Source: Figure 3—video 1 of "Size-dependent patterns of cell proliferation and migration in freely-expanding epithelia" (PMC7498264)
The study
The authors grow circular single-layer sheets of MDCK-II dog kidney epithelial cells (stably expressing the FUCCI cell-cycle marker) inside silicone stencils on collagen-coated plastic for about 18 h, remove the stencil, and image the sheets as they expand freely for about 46 h. They compare 'small' (1.7 mm initial diameter) and 'large' (3.4 mm) tissues.

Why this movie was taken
To follow cell motion inside one sample small tissue. Left panel: phase contrast of the monolayer (4X objective, montaged, one image every 20 min). Right panel: trajectories of individual tracked cells in the same tissue, drawn as pale lines that build up through time; this is computed tracking, not a fluorescence image, and line brightness is not stated to report any signal. FUCCI signal is not shown. The printed clock runs from 1320 to 2400 min (22 to 40 h), presumably after stencil removal. Printed scale bar: 1 mm, although the tissue looks larger against it than the stated size would suggest, so treat absolute lengths with caution.

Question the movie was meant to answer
How do cells in different parts of a small tissue move during this period of free expansion?

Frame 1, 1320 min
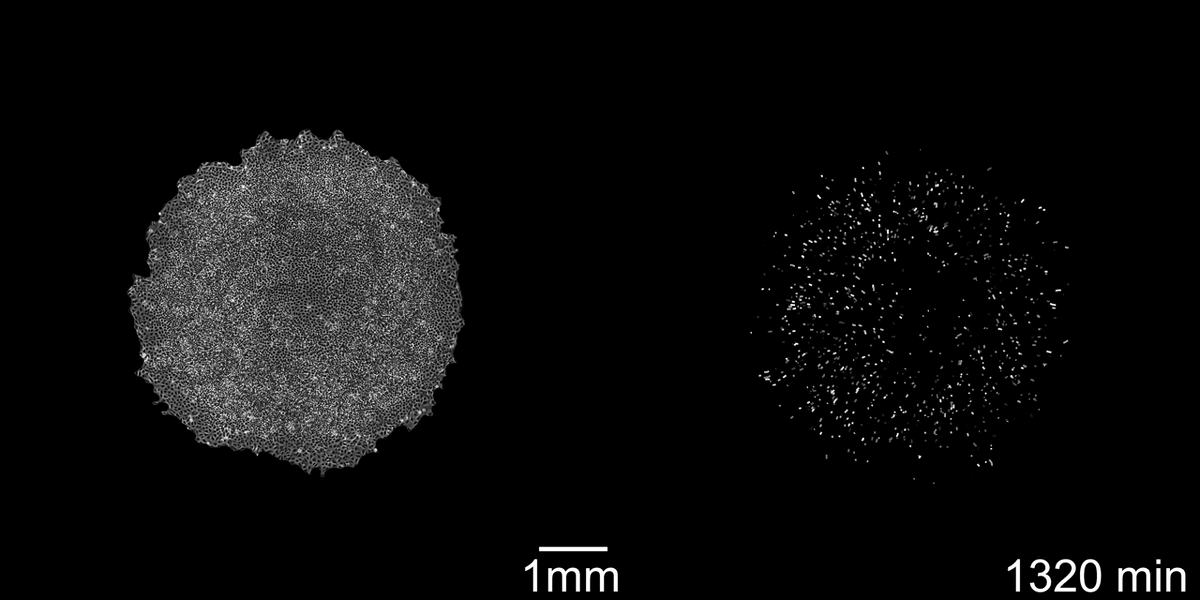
An MDCK sheet is a single layer of kidney epithelial cells joined by cadherin junctions and anchored to collagen through integrins. From other work, edge cells facing free space extend lamellipodia and crawl outward, while cells behind them also generate traction through lamellipodia tucked beneath their neighbours. Because the junctions transmit force, each cell's polarity and motion can be shaped by the cells around it, and crowding tends to slow migration and division. The experiment asks how far outward motion reaches into a small tissue, and whether interior cells follow the edge, jostle in place or organize another collective flow.

At 22 h, the tissue is an intact, confluent, roughly circular sheet. Its scalloped margin, with blunt protrusions most obvious along the upper rim, suggests that some edge groups have advanced ahead of others, probably behind leader cells, though individual leaders cannot be resolved here. The trajectories have only begun, so each short dash is too brief to establish a cell's direction or persistence. Tracks are sparse and faint near the centre; those cells may be moving less, but the phase image shows a continuous monolayer there, so this is not a hole and could reflect incomplete tracking.

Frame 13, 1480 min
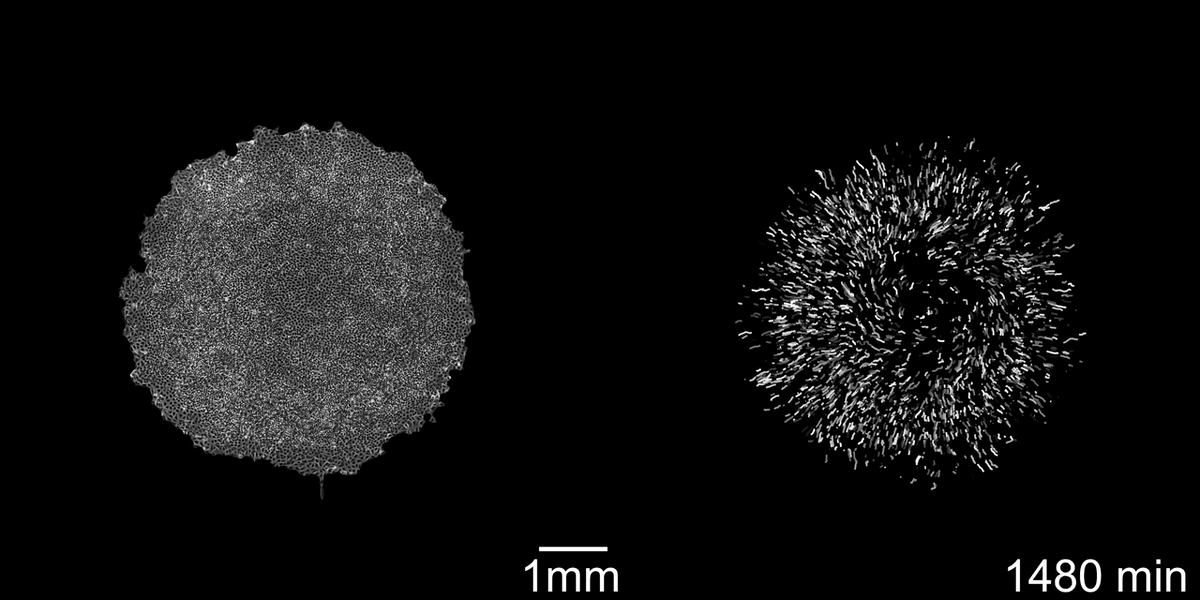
The sheet is expanding as a coordinated collective, and its inner cells already circulate clockwise as they move outward. Its diameter grows by about 4.6% (9.5% in area) in 160 min while it stays confluent, so cells probably spread, divide or both as they advance. The edge gains about 28 µm/h, scaled from the companion movie of the same tissue because this movie's own bar makes it too large. Tracks through the broad outer zone lengthen into radial, fairly straight paths aligned with their neighbours, as expected if junctional pulling and cryptic lamellipodia keep polarity pointed outward.

Closer to the centre, many tracks bend and run partly around it, clearest to its left and right. The phase texture moves the same way: within about 0.9 mm of the axis, cells drift around it at roughly 13–15 µm/h and outward about as fast, so their paths are spirals. Rotation could arise when cells far from free space align with their neighbours instead of with the edge. Few central cells are tracked, although the phase image shows them moving.

At the lower margin, a short protrusion advances and then a thin strand 0.15 mm long appears beyond it within one 20-min step. That is too fast for crawling, and its tip then stays put, so it is probably a fixed fibre or debris that the cells have touched, not a finger they grew.

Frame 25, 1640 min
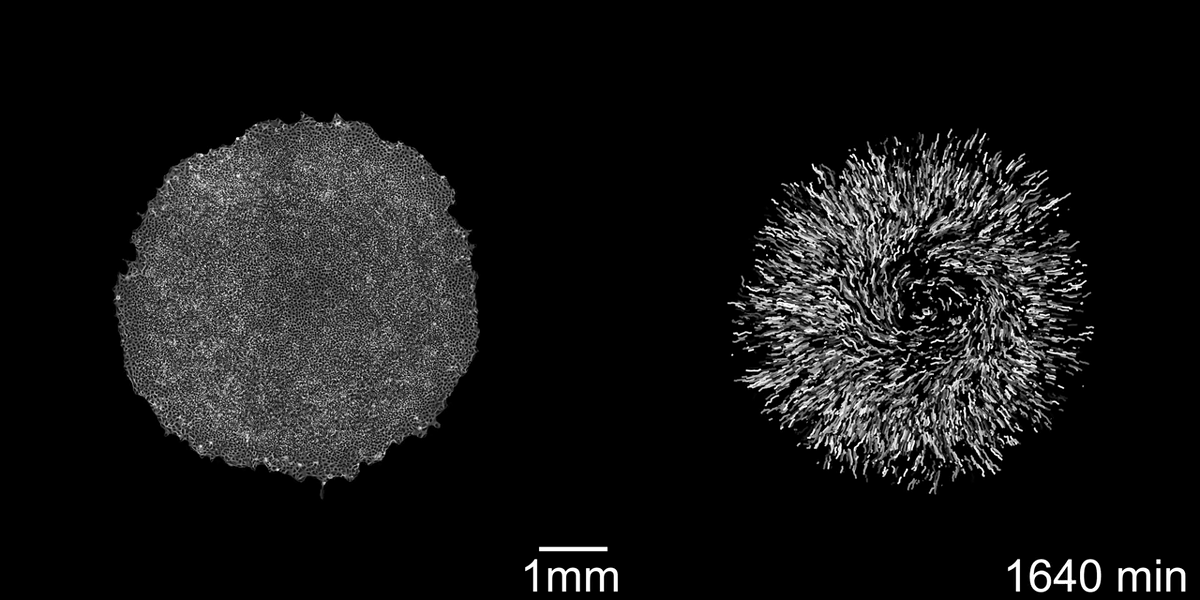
The inner cells' swirl now shows as one coherent vortex that merges into the outward flow. Over these 160 min, tracks around the centre lengthen into aligned arcs that open into a spiral, while tracks in the outer zone stay straight and nearly radial. The phase texture confirms clockwise rotation, which quickens from about 15 to 19 µm/h around the axis. Meanwhile the same inner cells lose about a third of their outward speed, so their motion is turning from spiralling out toward circling. Such a flow could arise when junctional coupling aligns each cell's polarity with its neighbours' and free space imposes no direction. The core itself keeps short tracks, as expected near a rotation axis, although few cells are tracked there.

Rotation does not replace expansion: the confluent sheet widens by roughly 4%, and several clefts in its margin become shallower, including a deep one at the upper left. Edge cells there probably crawl or are pulled forward to level the front.

The lower strand shortens only because the front approaches its motionless tip. It also drops out of view for about 40 min and returns in the same place. In the companion FUCCI movie of this tissue, an elongated object much brighter than the nuclei sits still at the same place. That fits debris better than a leader cell.

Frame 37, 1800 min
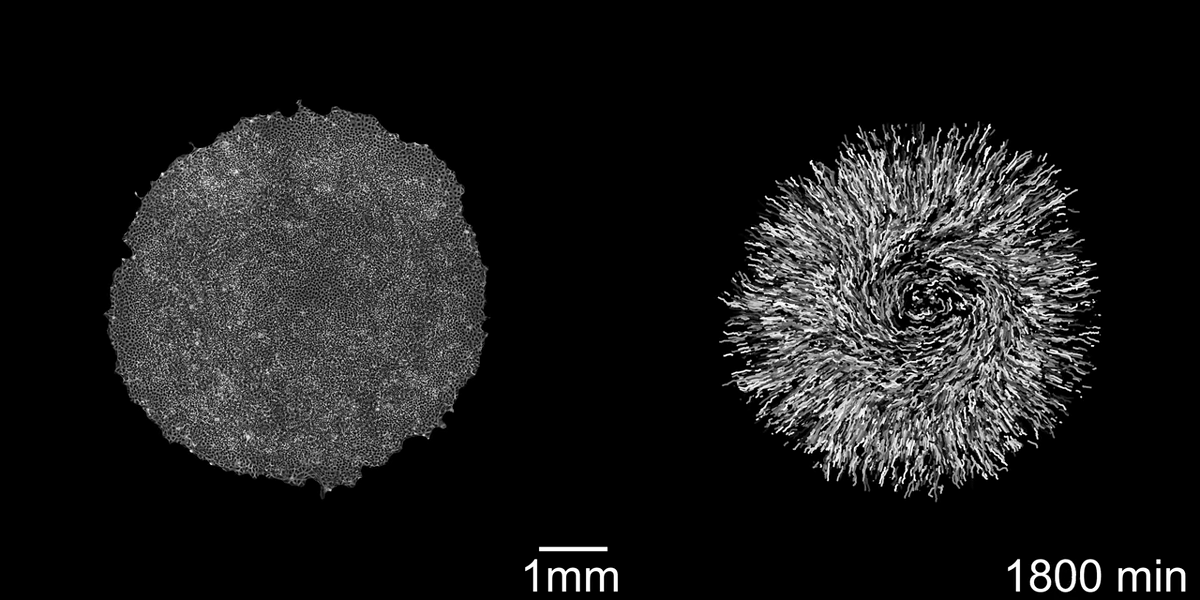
The inner cells keep circulating clockwise as one persistent vortex while the outer cells keep crawling outward. Over these 160 min the arcs around the core lengthen along the curves they had already started, around nearly the same axis. This makes a brief, random fluctuation less likely. Stage drift would shift every track the same way, so it cannot explain paths that curve around a common point.

The flow is becoming a closed circulation. Inner cells turn at about 19–20 µm/h, but their outward drift falls to roughly 4–6 µm/h while the edge holds its speed. The inner tissue has therefore nearly stopped adding area, and the growth has shifted toward the outer belt; crowding could be the reason, but density is not measured here. Short, curved tracks now ring more of the core, so its cells are present and moving. Such persistence probably reflects feedback: in a model of confined sheets, polarity that turns toward a cell's own velocity is enough to sustain coherent rotation [PMC4686989].

The sheet widens by about 4% and remains confluent. The lower strand's tip stays put while the front nearly reaches it, as expected of a fixed object.

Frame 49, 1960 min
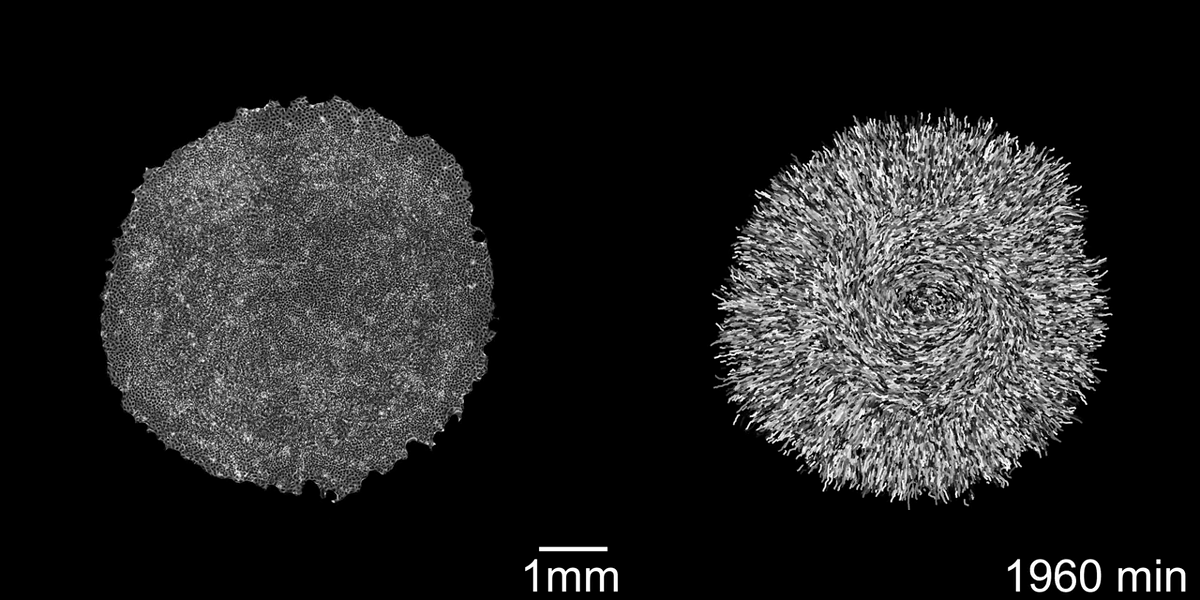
The vortex persists and still sits inside an outward-moving sheet. From 1820 to 1860 min a dense new set of tracks starts all over the tissue. That is a tracking restart, not a burst of division, but it gives a fresh test: the new paths curve around the same axis with the same handedness, and the outer ones again run nearly radially. The phase texture agrees, with inner cells still circling at about 20 µm/h, so the circulation is ongoing and has lasted through all the nearly 11 h since 1320 min.

Many tracked cells now fill the core, so its earlier emptiness was largely incomplete tracking. Their dashes are still short mainly because they are only about two hours old. Inner cells now have almost no outward drift, so the core circulates without expanding.

The sheet widens by about 4%, at an unchanged pace. Its margin stays uneven: clefts open on both sides of the old lower strand, as if the edge snags on it while cells beside it advance. Another opens at the upper right, where a thin process bridges its mouth by 1960 min and briefly encloses a small gap; neighbouring edge groups there probably advance at different rates.

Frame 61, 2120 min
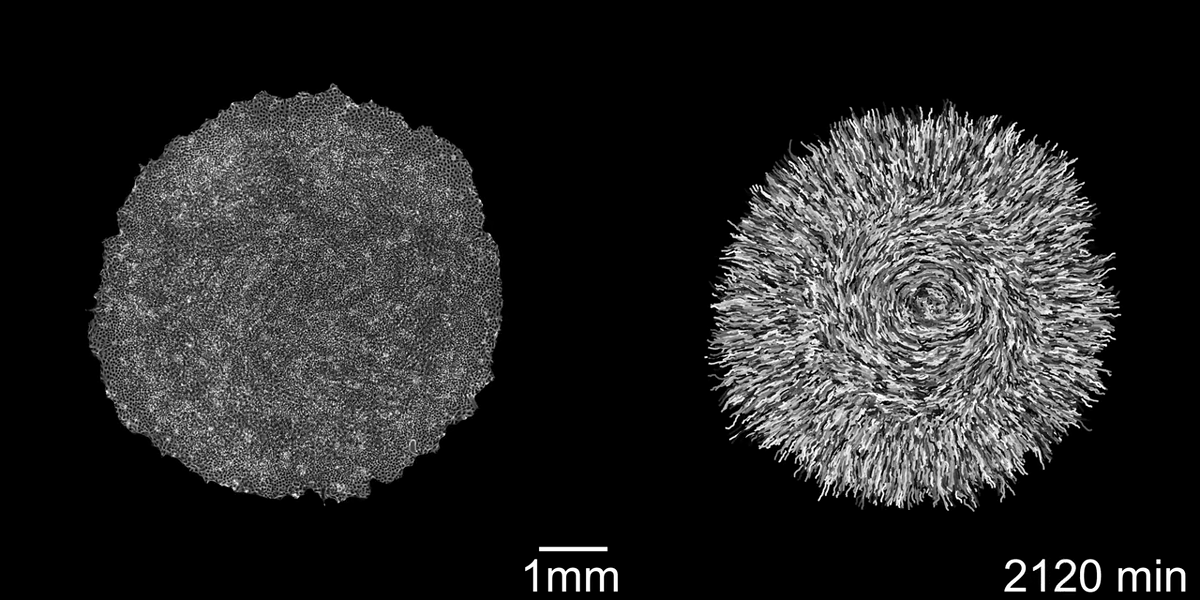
The inner cells still circulate as one vortex, now seen most clearly, while the outer half of the sheet keeps advancing outward. Since the tracking restart, arcs close to the axis have lengthened into nearly concentric rings, and only a small knot of short, tangled tracks remains. The rings are many short arcs laid side by side, not full turns: cells 0.4 mm from the axis have turned only about 13° since the restart. Near-circular paths are what remain once outward drift has vanished, and inner cells now show almost none. The axis has barely shifted, so neighbour alignment probably keeps sustaining the rotation.

The sheet widens by about 4%, with the edge still moving at about 30 µm/h, so new area now comes mainly from the outer belt. The upper-right cleft fills, and those beside the old strand largely fill as the front passes over that fixed spot, probably by flanking cells crawling and junctional cables pulling them shut, though neither is resolved. Cells in a band around much of the margin look larger than the finely packed interior, consistent with spreading into free space at the edge; interior cells are too close to the resolution limit to be sized.

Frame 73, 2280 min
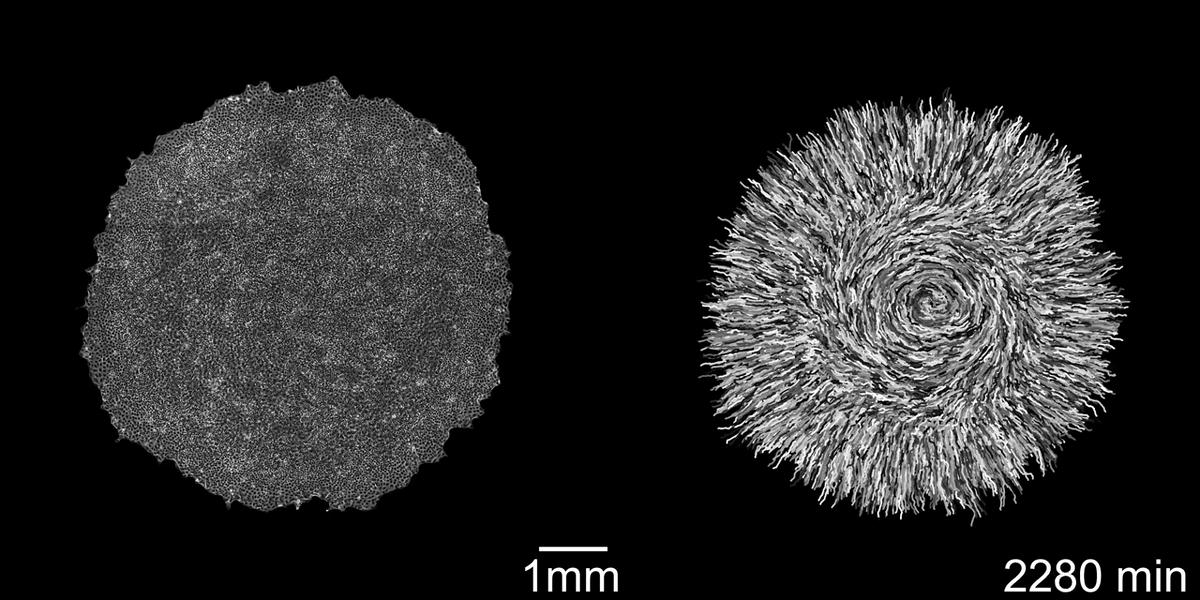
The vortex and the outward advance continue side by side, but the circulation is beginning to slow. It has been present throughout the 16 h since 1320 min. Inner cells extend their arcs around an axis that has barely moved, and the unaligned knot tightens into a small curl, so nearly every tracked inner cell shares the flow. Their speed around the axis falls from about 19 to 15 µm/h over this interval, while the edge keeps its pace at about 30 µm/h, so this is not a general loss of motility. Farther out, arcs unwind smoothly into long radial paths without an abrupt boundary, suggesting that junctional coupling passes direction gradually between the two flows.

The confluent sheet widens steadily by about 4%, or roughly 8% in area. With MDCK cells dividing about every 18 h in other work [PMC7174381], division could supply much of that area, so cells need not all be thinning; rotation alone adds none.

The margin advances unevenly. A cleft beside the old lower strand reopens and deepens between two lobes, so its earlier filling was temporary. Small pointed protrusions along the upper-left edge probably mark local leader cells.

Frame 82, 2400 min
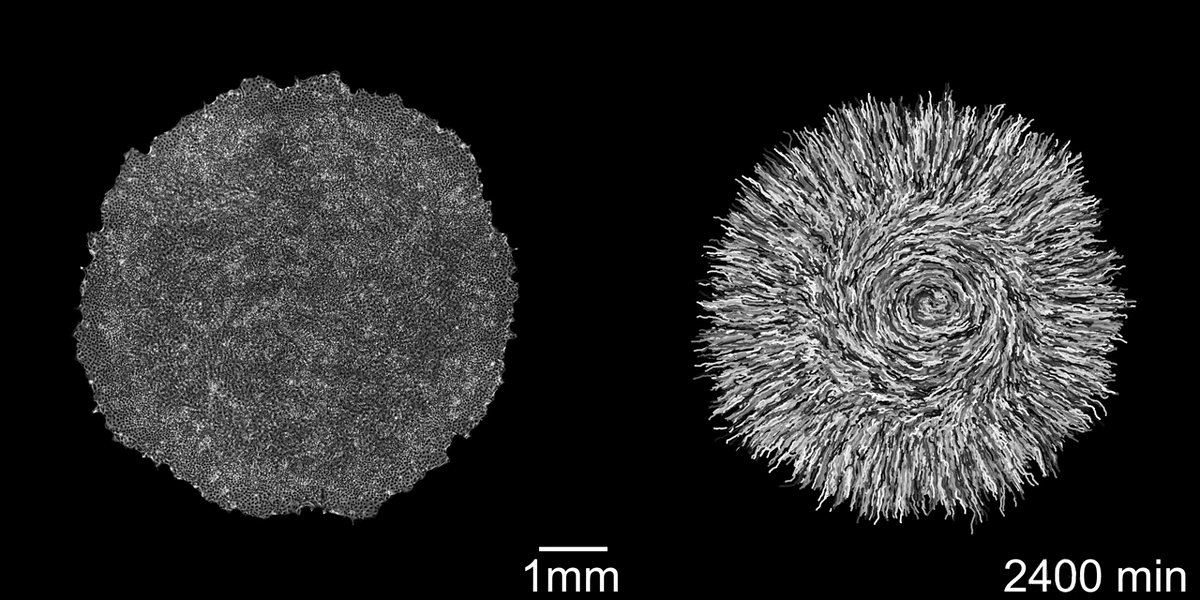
The outer cells still carry the sheet outward, while the inner vortex keeps its axis and handedness but clearly slows. Inner cells now circle at about 13 µm/h, roughly a third below their peak. Over these 120 min the confluent tissue widens by about 3%, an edge speed of about 29 µm/h, nearly the same as before, and the outermost radial paths extend with it. Arcs near the core look almost unchanged because old paths stay drawn and overlap; the slowdown shows in the phase texture instead. Since the edge keeps its pace, the slowing belongs to the interior. Rising crowding could damp the flow, but no density measurement here supports that.

By now cells close to the axis have gone only about a quarter turn since 1320 min, and those 0.4 mm out about an eighth, so the vortex is a slow, long-lived drift, not repeated revolutions.

At the lower margin, the cleft narrows to a shallow notch by the last frame as its floor and flanking lobes close in, probably through edge crawling with some junctional cable tension. Elsewhere the edge keeps many small pointed protrusions, as expected of local leaders. The interior's brighter, patchier look in the last frame probably reflects focus or display contrast, since similar brightness jumps recur earlier.

By 40 h, position in this small tissue still sets the pattern: radial advance outside, one shared vortex inside.

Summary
MDCK cells move as one mechanically connected sheet. From other work, cadherin junctions transmit pulling forces and align neighbours' polarity, while lamellipodia supply traction on collagen. At 1320 min the tissue is confluent and its tracks are too short to show direction, but the phase texture shows that inner cells already turn clockwise in the first hours. By 1480 min outer cells follow straight, mostly radial paths and inner ones spiral outward. By 1640 min the tracks draw one coherent vortex that opens smoothly into the outward flow.

Rotation within about 0.9 mm of the axis quickens from roughly 13 to 20 µm/h by about 1900 min, then slows to 13 µm/h by the end. Over the same time inner cells lose nearly all their outward drift, so a spiral becomes an almost closed circulation. New tracks started from 1820 to 1860 min reproduce the same axis and handedness. Even so, cells near the axis make only about a quarter turn in 18 h. Over that time the edge advances steadily at 26–31 µm/h, and the sheet widens by about one third, or 75% in area, without losing overall continuity. Cell division and spreading probably both supply that area, but neither was measured.

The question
Cells move according to position. Outer cells advance radially toward free space, inner cells circulate clockwise around a nearly fixed central axis, and cells between them follow spiral paths that combine both motions. The movie answers this clearly for the pattern of motion in this one tissue: 1640 min first shows the whole vortex in tracks, 1960 min confirms it with new tracks, and 2120 and 2400 min show the two zones best. Accumulated lines hide changes in speed, which the phase images supply. The printed scale bar makes the tissue about 1.5 times too large; the companion expansion movie of the same tissue gives 3.2 mm at 1320 min and 4.2 mm at 2400 min. The movie does not test cause or show how common the vortex is.

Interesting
1. One vortex stays near the tissue centre for the full 18 h. Its persistence is well supported; its origin is a guess. In the companion movie of the same tissue, net rotation is only a few µm/h in the hours after release and builds through about 30 h, so it more likely grows during expansion than carries over at full strength from the stencil. The large tissue beside it shows no comparable net rotation about its centre. Small T84 colonies also rotate while expanding freely, with either handedness equally likely [PMC9943890]. Image many tissues from release, vary shape and starting density, and weaken E-cadherin or α-catenin; replicates would also show whether handedness is random or reflects cell chirality.

2. The margin meets what is probably a fixed fibre or debris at its lower edge. Its tip never moves as the front reaches and passes it, while clefts open and close beside it. Snagging is a plausible cause of those clefts, and actomyosin cables and flanking crawl are candidate ways to close them; none is shown. Place obstacles deliberately, image actin and myosin at high magnification, then inhibit ROCK or Rac locally.

3. Area grows about 75% in 18 h, close to one MDCK cycle reported elsewhere [PMC7174381], so division could nearly match expansion overall. Yet area is not added evenly: the inner tissue nearly stops expanding by about 1960 min while the outer belt goes on. If inner cells keep dividing, they should crowd, which could explain the fading rotation. The areas are fairly secure; the balance is not. Count nuclei and map FUCCI states by radius, with and without blocked division.

